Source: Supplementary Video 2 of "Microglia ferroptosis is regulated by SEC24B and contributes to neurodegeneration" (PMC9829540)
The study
The authors grow human iPSC-derived neurons (motor neurons), astrocytes and microglia together and ask how each cell type responds to excess iron and to ferroptosis, an iron-dependent form of cell death driven by lipid peroxidation. Ferroptosis is induced with iron (FeSO4) plus RSL3, an inhibitor of GPX4.

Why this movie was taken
It is one of a pair of live recordings comparing cultures with and without microglia. This one is the culture without microglia, so only neurons and astrocytes. The treatment is presumably 1,600 µM iron + 1 µM RSL3, as in the matching experiments; the caption says only "ferroptosis". Single panel: grey is transmitted light; red is presumably Draq7, a dye that marks dead cells. Imaged on an Incucyte S3, once per hour according to the methods. The printed clock runs from day 0, 0:00 to day 1, 0:00 (24 h); its zero relative to adding treatment is not stated. Scale bar 200 µm; field about 0.85 × 0.63 mm.

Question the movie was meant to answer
In cultures lacking microglia, does cell death occur under ferroptosis-inducing treatment, and if so when, where and how much?

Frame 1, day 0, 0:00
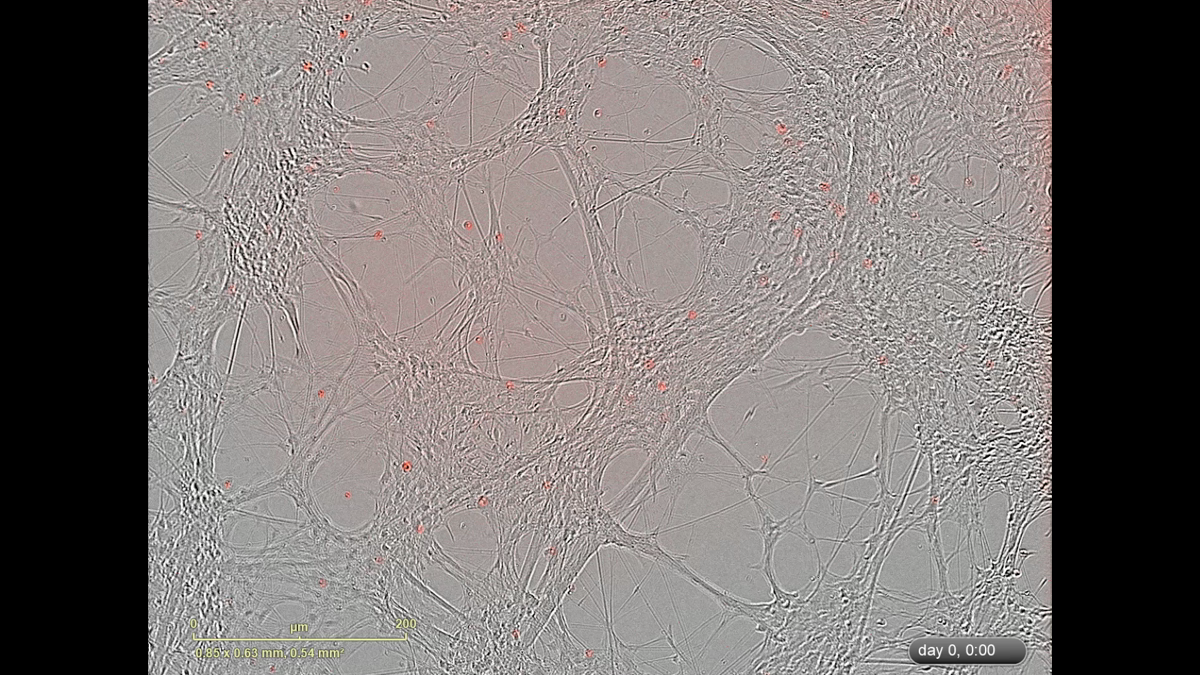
Human motor neurons and astrocytes have organised themselves into a living mesh. Crowded cell bodies and bundled processes form thick tracts, and fine, taut neurites cross the cell-free gaps between them. Transmitted light alone cannot reliably separate neurons from astrocytes here, though many of the thin, straight processes are probably axons.

From other work, such cells survive because GPX4 uses glutathione to detoxify lipid peroxides in their membranes, while iron is kept safely stored; astrocytes commonly support neurons with glutathione precursors. The presumed treatment attacks both defences: added iron feeds the radical chemistry that spreads lipid peroxidation, and RSL3 blocks the repair enzyme. If peroxidation wins, membranes fail and Draq7, presumably the death dye here, enters and binds DNA. With microglia absent, the test is whether neurons and astrocytes die without them.

At clock zero the network is largely intact: neurites are continuous, without widespread beading or breakage, and most cells exclude the dye. Several dozen scattered, roughly nucleus-sized Draq7 spots, mostly within the tracts, mark cells already dead. They may be ordinary culture losses or early treatment deaths, since the time of dosing is unknown. The diffuse haze is background rather than death, so new compact spots above this baseline are what will count.

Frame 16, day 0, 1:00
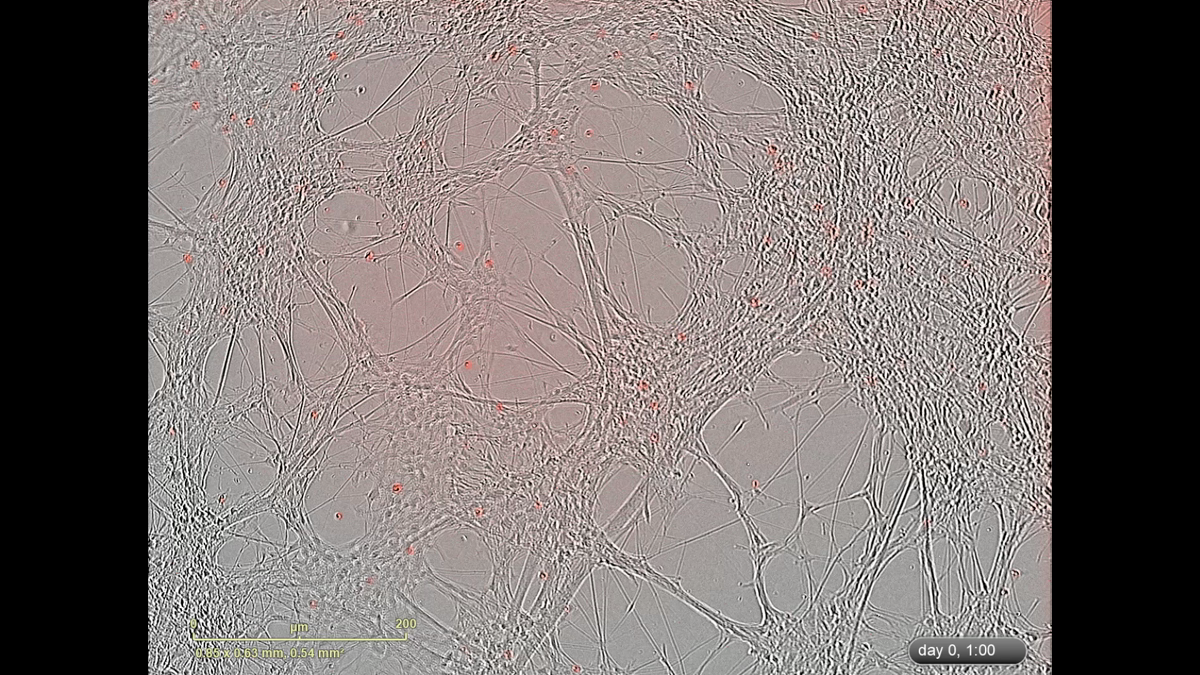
The neurons and astrocytes are still holding their membranes closed: in this hour there is no clear wave of new Draq7 uptake. Most of the distinct dye-positive nuclei are the same ones as before, keeping their positions relative to neighbouring neurites once the small shift of the whole field is allowed for. These dead cells have stayed where they died, though an hour is too short to tie that to the absence of microglia.

The mesh is also holding. The same bundles border the same gaps, and the fine neurites remain continuous, without widespread beading or retraction. Cell bodies in the tracts look coarser and more sharply relieved, but a focus change could explain this, so swelling or rounding cannot be claimed yet.

In other cells, lipid peroxides build up before the membrane becomes leaky enough for a death dye. If treatment has begun, such damage may be accumulating unseen here, since Draq7 reports only the final failure.

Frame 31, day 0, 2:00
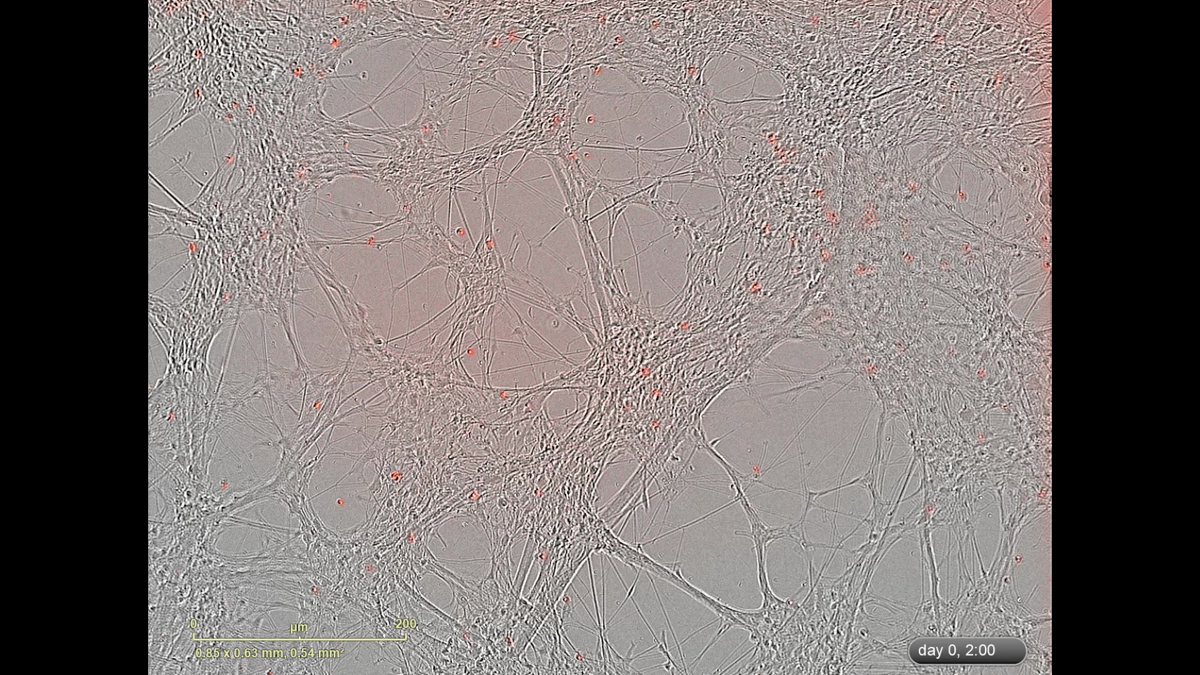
Most neurons and astrocytes are still keeping Draq7 out, but the first few additional deaths may be appearing in the dense tract beside the large cell-free gap. Several nuclei there are newly dye-positive or clearer than an hour ago, mostly faint and diffuse. Faint staining could mean membranes that have only just begun to leak, or dead nuclei previously hidden by the strong relief of the tract. Elsewhere the earlier dead nuclei persist in place, so there is no culture-wide wave of death.

The coarse relief of the cell bodies has largely gone from this tract and from the opposite side of the culture, yet it remains in the central bundles. Such a patchy reversal favours focus over the swelling considered earlier, although flattening or softening of stressed cells is not excluded. The main bundles still span their gaps. Some fine neurites look fainter, but without clear beading or breakage, degeneration cannot be claimed.

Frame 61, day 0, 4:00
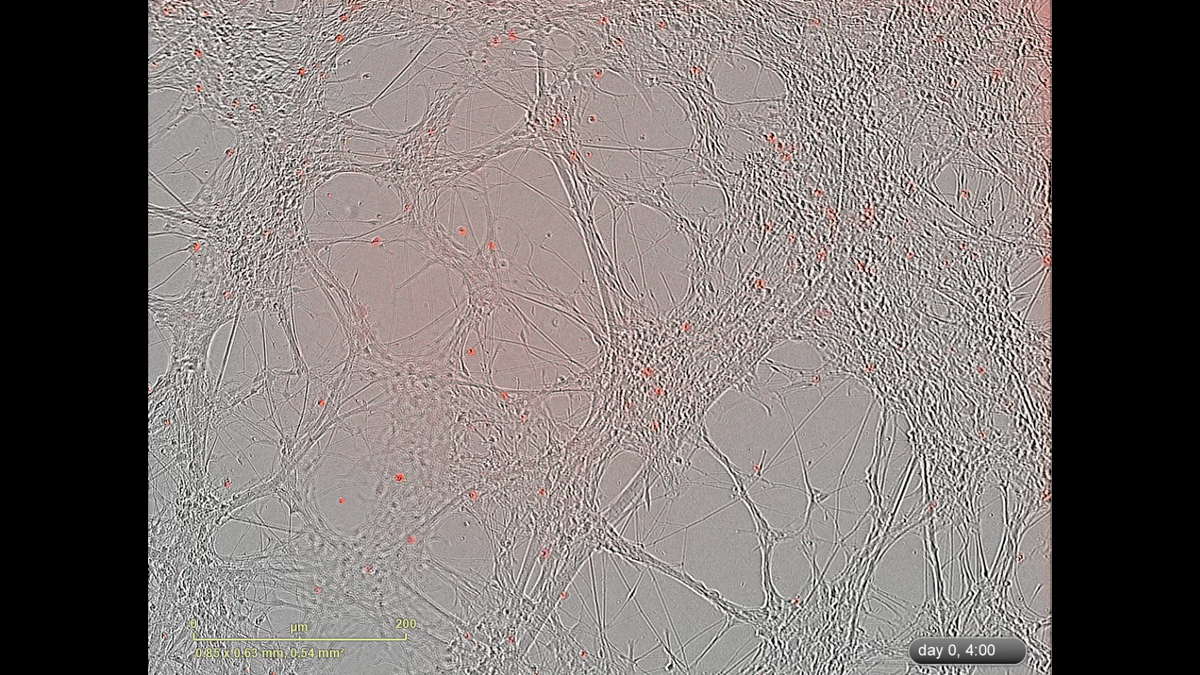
Two hours on, most neurons and astrocytes still hold their membranes shut against Draq7, and no wave of death has begun. In the dense tract, the nuclei suspected of having just started to leak have neither multiplied nor clearly brightened. That weakens the reading of fresh deaths there and favours cells already dead and seen more or less clearly as focus changed. At most a couple of new positives appear, around the margins of the large cell-free gap, a trickle that ordinary culture loss could explain.

The cell bodies of this tract have regained their coarse relief while those on the opposite side have blurred, so the earlier loss was mainly focus rather than softening. The fine neurites that had looked faint are again crisp and continuous across the gap, which argues against degeneration.

If the treatment is already acting, the cells' remaining antioxidant defences are probably still containing lipid peroxidation, or the damage has not yet ruptured membranes; this dye cannot distinguish the two.

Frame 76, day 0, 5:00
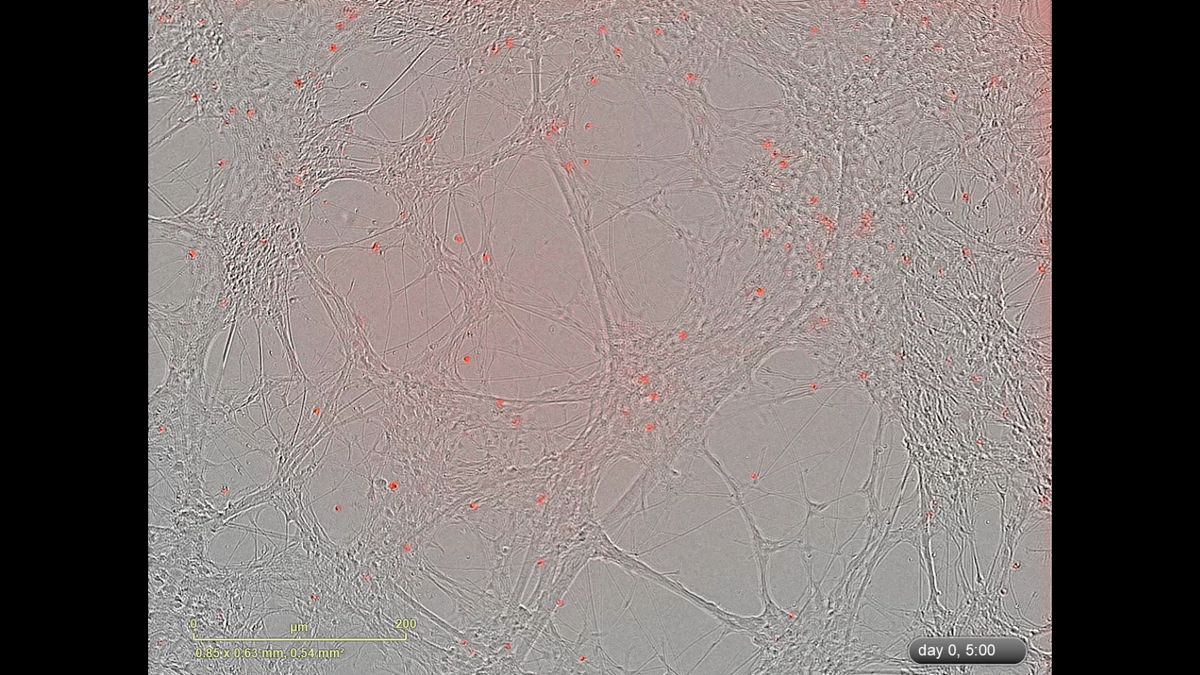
Most neurons and astrocytes are still excluding Draq7, so five hours into the clock there is no wave of membrane rupture. In the dense tract, nearly every dye-positive nucleus was already positive an hour ago and holds its place relative to its neighbours. Some look brighter, but the surrounding relief has faded too, so they are probably just easier to see. This further weakens the earlier suspicion of fresh deaths there.

The tract's cell bodies now look flat and smooth, but this change ends along a straight line cutting through continuous tissue, so it is largely an imaging effect rather than cells collapsing. Beyond that line, a few small rounded or curled structures have become visible on processes crossing the small gap. They could be early neurite beading or retraction, or detail brought out by focus; they matter only if they persist and spread. Elsewhere the main bundles remain continuous, so any peroxidation under way is probably still short of membrane failure in most cells.

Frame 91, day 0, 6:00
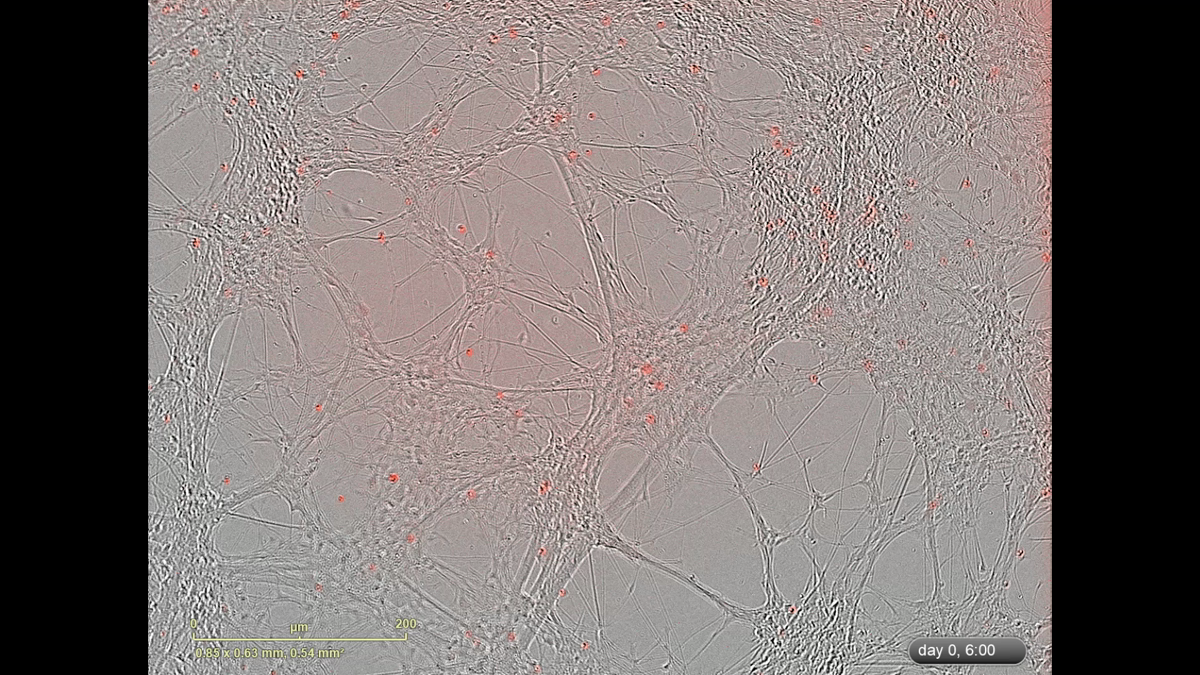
Most neurons and astrocytes still keep their membranes intact against Draq7, so the sixth hour passes without a wave of death. Nearly all dye-positive nuclei, including the clusters in the dense tract, match those of an hour ago once the whole field's small shift is allowed for. They have neither multiplied nor clearly brightened, which again favours older deaths over a spreading front.

The tract's cell bodies have regained coarse relief, but within straight-edged patches that cut through continuous tissue, so this is imaging rather than swelling. The rounded structures suspected of being early neurite beading in the small gap are no longer distinct, which weakens that reading.

Many neurites still span the gaps and the main bundles hold. A few short, seemingly isolated segments in the central gap could be broken neurites or partly focused ones. Lipid peroxidation may be building in these cells, but neither the dye nor the network yet shows it.

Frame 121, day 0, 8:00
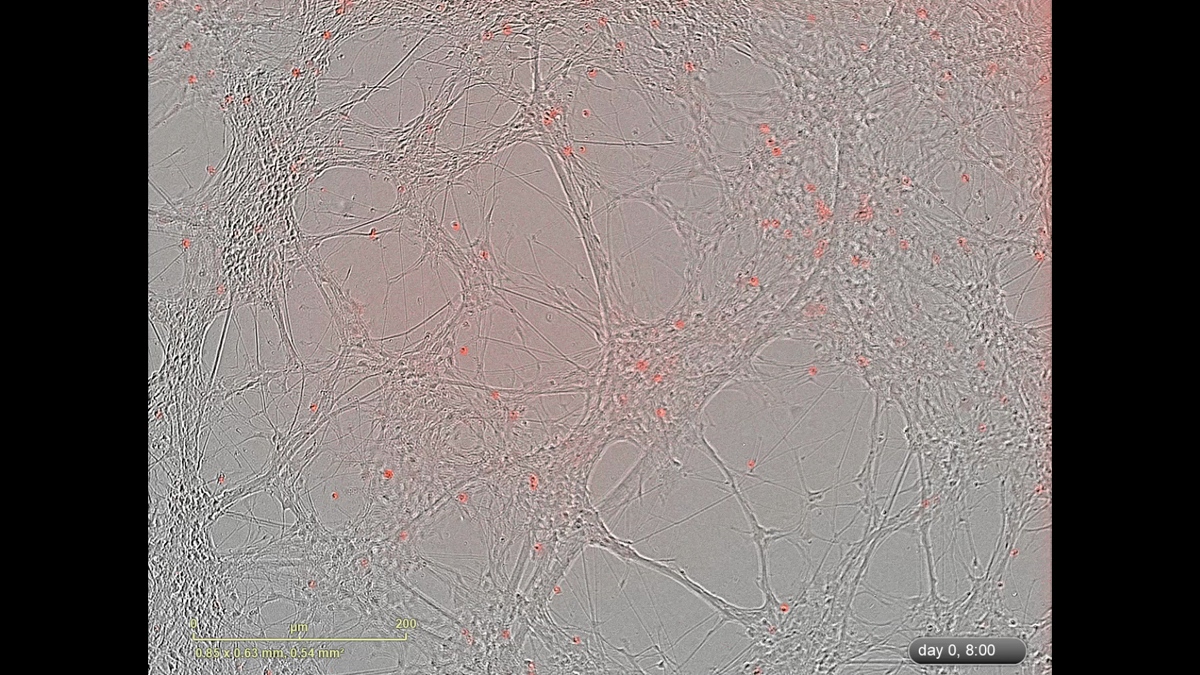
Neurons and astrocytes are still resisting membrane rupture eight hours into the clock. In the dense tract, the same clusters and isolated Draq7-positive nuclei persist without clear multiplication or spread, and the dead nuclei in the central junction and around the gaps also remain largely in place.

In sensitive cell lines, RSL3 often causes lytic death within hours. If the presumed treatment began near clock zero, these cells are probably limiting lipid peroxidation comparatively well, perhaps through GPX4-independent antioxidants or low available iron. A later dosing time would explain the same quiet.

The tract's cell bodies gained relief in its lower part an hour ago and have now lost it, so this is a focus effect rather than swelling and collapse. The main bundles remain continuous. Short, seemingly isolated neurite segments persist in the central gap, but they have not clearly multiplied, so progressive fragmentation is unsupported. The long-lasting dead nuclei show little sign of clearance, which fits a culture without microglia but does not prove that their absence is the cause.

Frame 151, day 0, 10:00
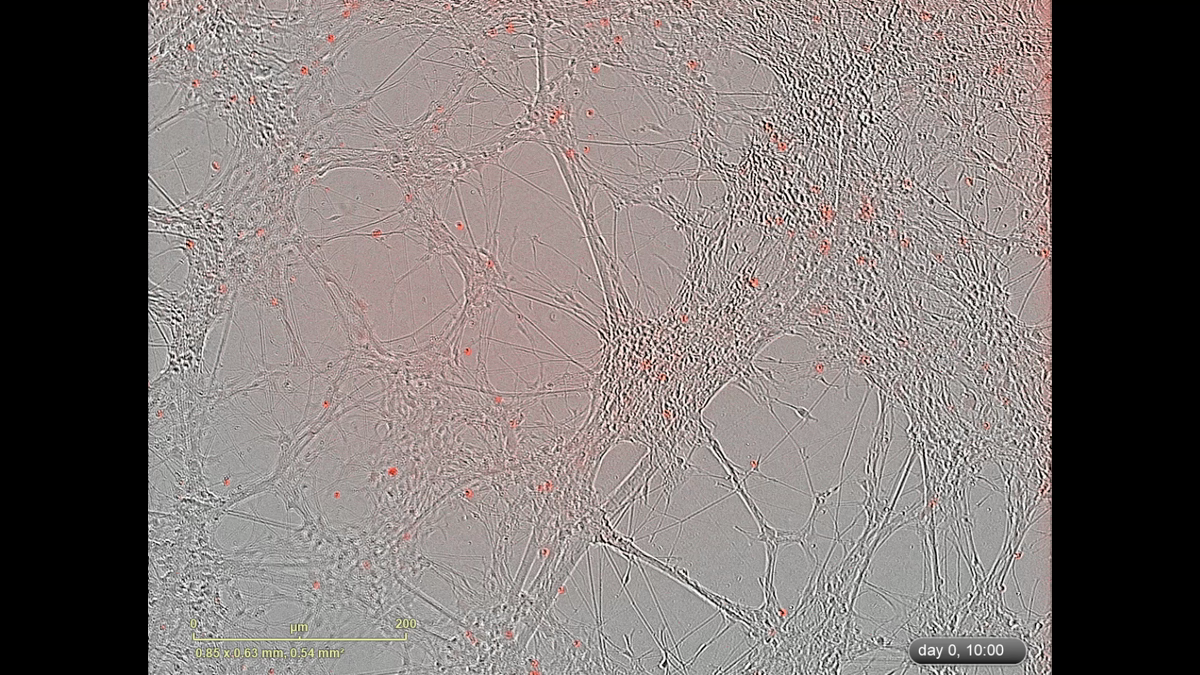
Ten hours into the clock, most neurons and astrocytes still keep their membranes sealed, and no wave of Draq7 uptake has started. In the dense tract the same dead nuclei remain in the same arrangement. Several look smaller or fainter as the surrounding cell bodies regain strong relief, so focus, not fresh leakage or dye loss, explains their changing brightness. In the tract on the opposite side, one distinct nucleus at the tract's lower edge is positive where no dye was evident at 8:00, so it is probably a single fresh death.

The neurites give no sign of collapse: taut, continuous processes span the large gap below the central junction, and the main bundles hold. A rounded, dye-free cell body with a trailing process now stands out on the neurites inside this gap, where only an indistinct shape lay at 8:00, and several small rounded bodies have gathered at the star-shaped neurite junction nearby. They could be cells migrating along the neurites or cells beginning to round under stress; none has taken up dye. If treatment is under way, any lipid peroxidation probably remains below the level that ruptures most cells.

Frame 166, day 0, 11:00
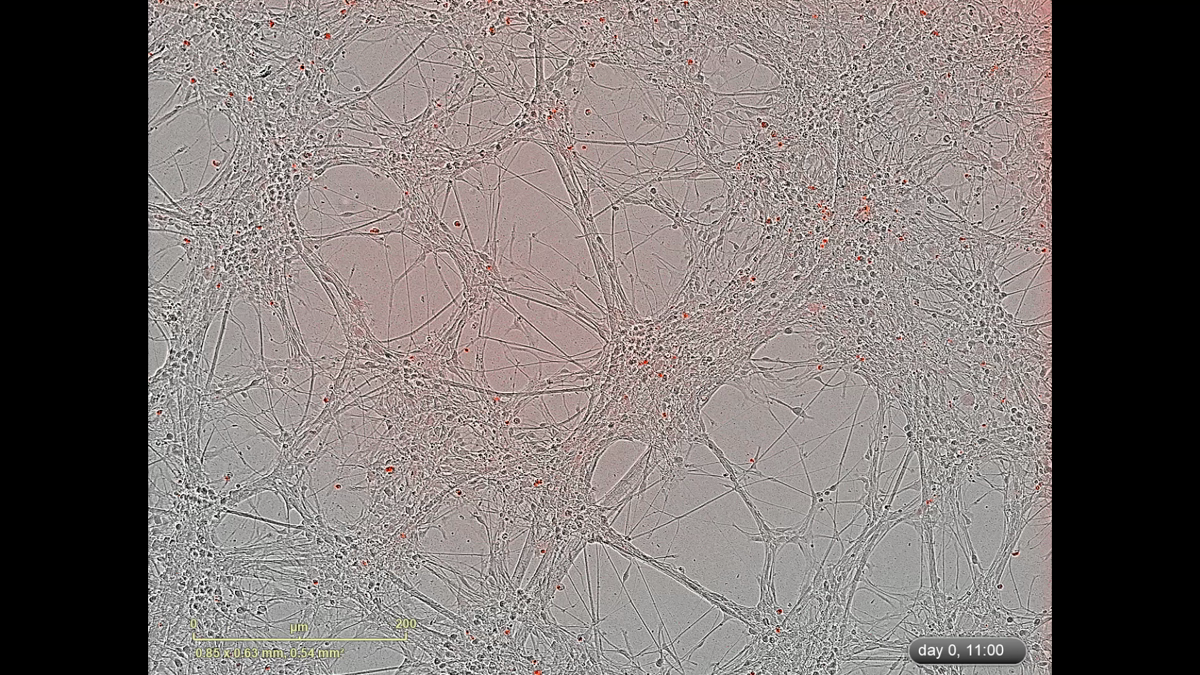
Neurons and astrocytes are still keeping their membranes closed, and the eleventh hour adds no wave of death. Around the central junction, nearly every Draq7-positive nucleus matches one seen an hour ago; a seemingly new one there was already faintly stained. Their signals are now smaller and sharper, several sitting on compact dark bodies, as expected of shrunken dead nuclei.

Across the tracts, many individual rounded cell bodies now stand out where there was coarse relief. If they had all rounded up within an hour, the neurites should have slackened or torn, but these remain taut and continuous. Because relief and dye spots sharpened together across the culture, a focus change is the better explanation, though subtle shrinkage cannot be excluded. Most of these bodies exclude the dye.

At least one spindle-shaped body on a neurite below the junction has kept its shape and place, so it is more likely a small cell or stable swelling than spreading degeneration.

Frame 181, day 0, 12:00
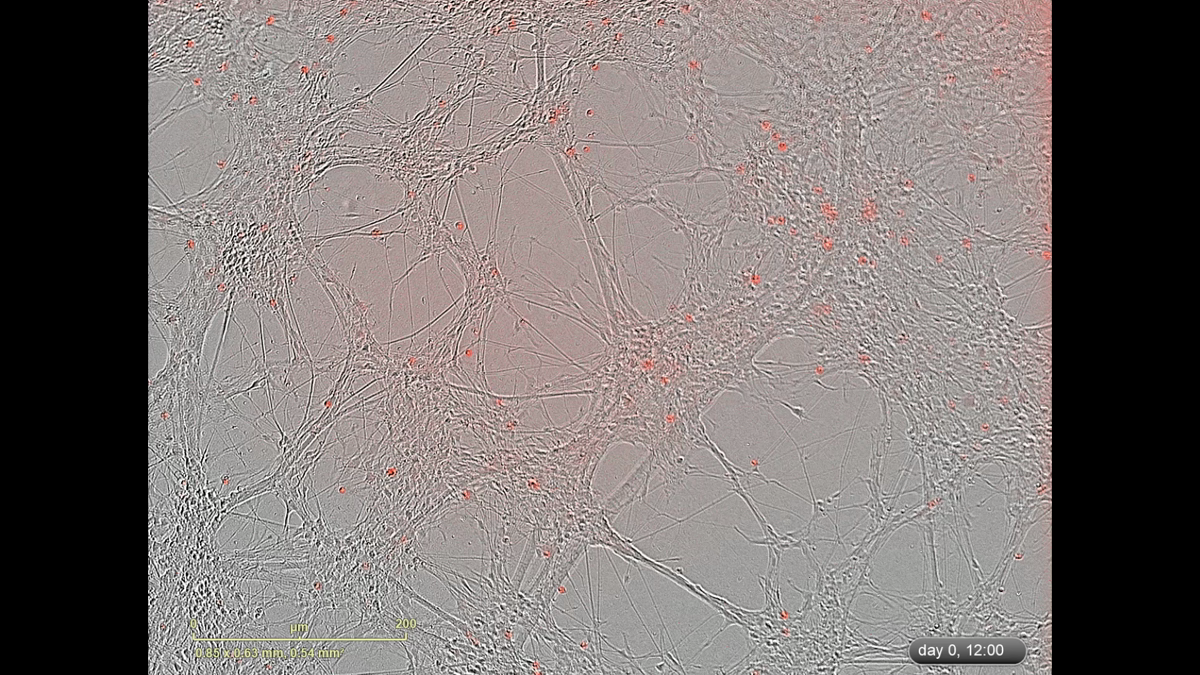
Halfway through the recording, most neurons and astrocytes still keep Draq7 out, and this hour brings no clear wave of membrane rupture. In the dense tract and central junction, nearly every dye-positive nucleus matches one from an hour ago, including the paired clusters and the short row beside them. These nuclei look broader and brighter, but because the surrounding cells blurred at the same time, this is better explained by focus than by more dye uptake. It also means that the compact signals at 11:00 were weak evidence for nuclear shrinkage.

One cell may be starting to fail: a small body sitting on a fine neurite in the central gap carries a first faint trace of dye, where the sharper view at 11:00 showed it unstained. The rounded cell bodies that stood out across the tracts have mostly merged back into coarse relief, so they probably did not reflect a lasting rounding response. Bundles and many fine neurites still span the gaps, and the spindle-shaped body below the junction remains in place. If treatment is acting, the cells' remaining antioxidant defences are probably still holding most membranes short of failure, though peroxidation itself is not visible here.

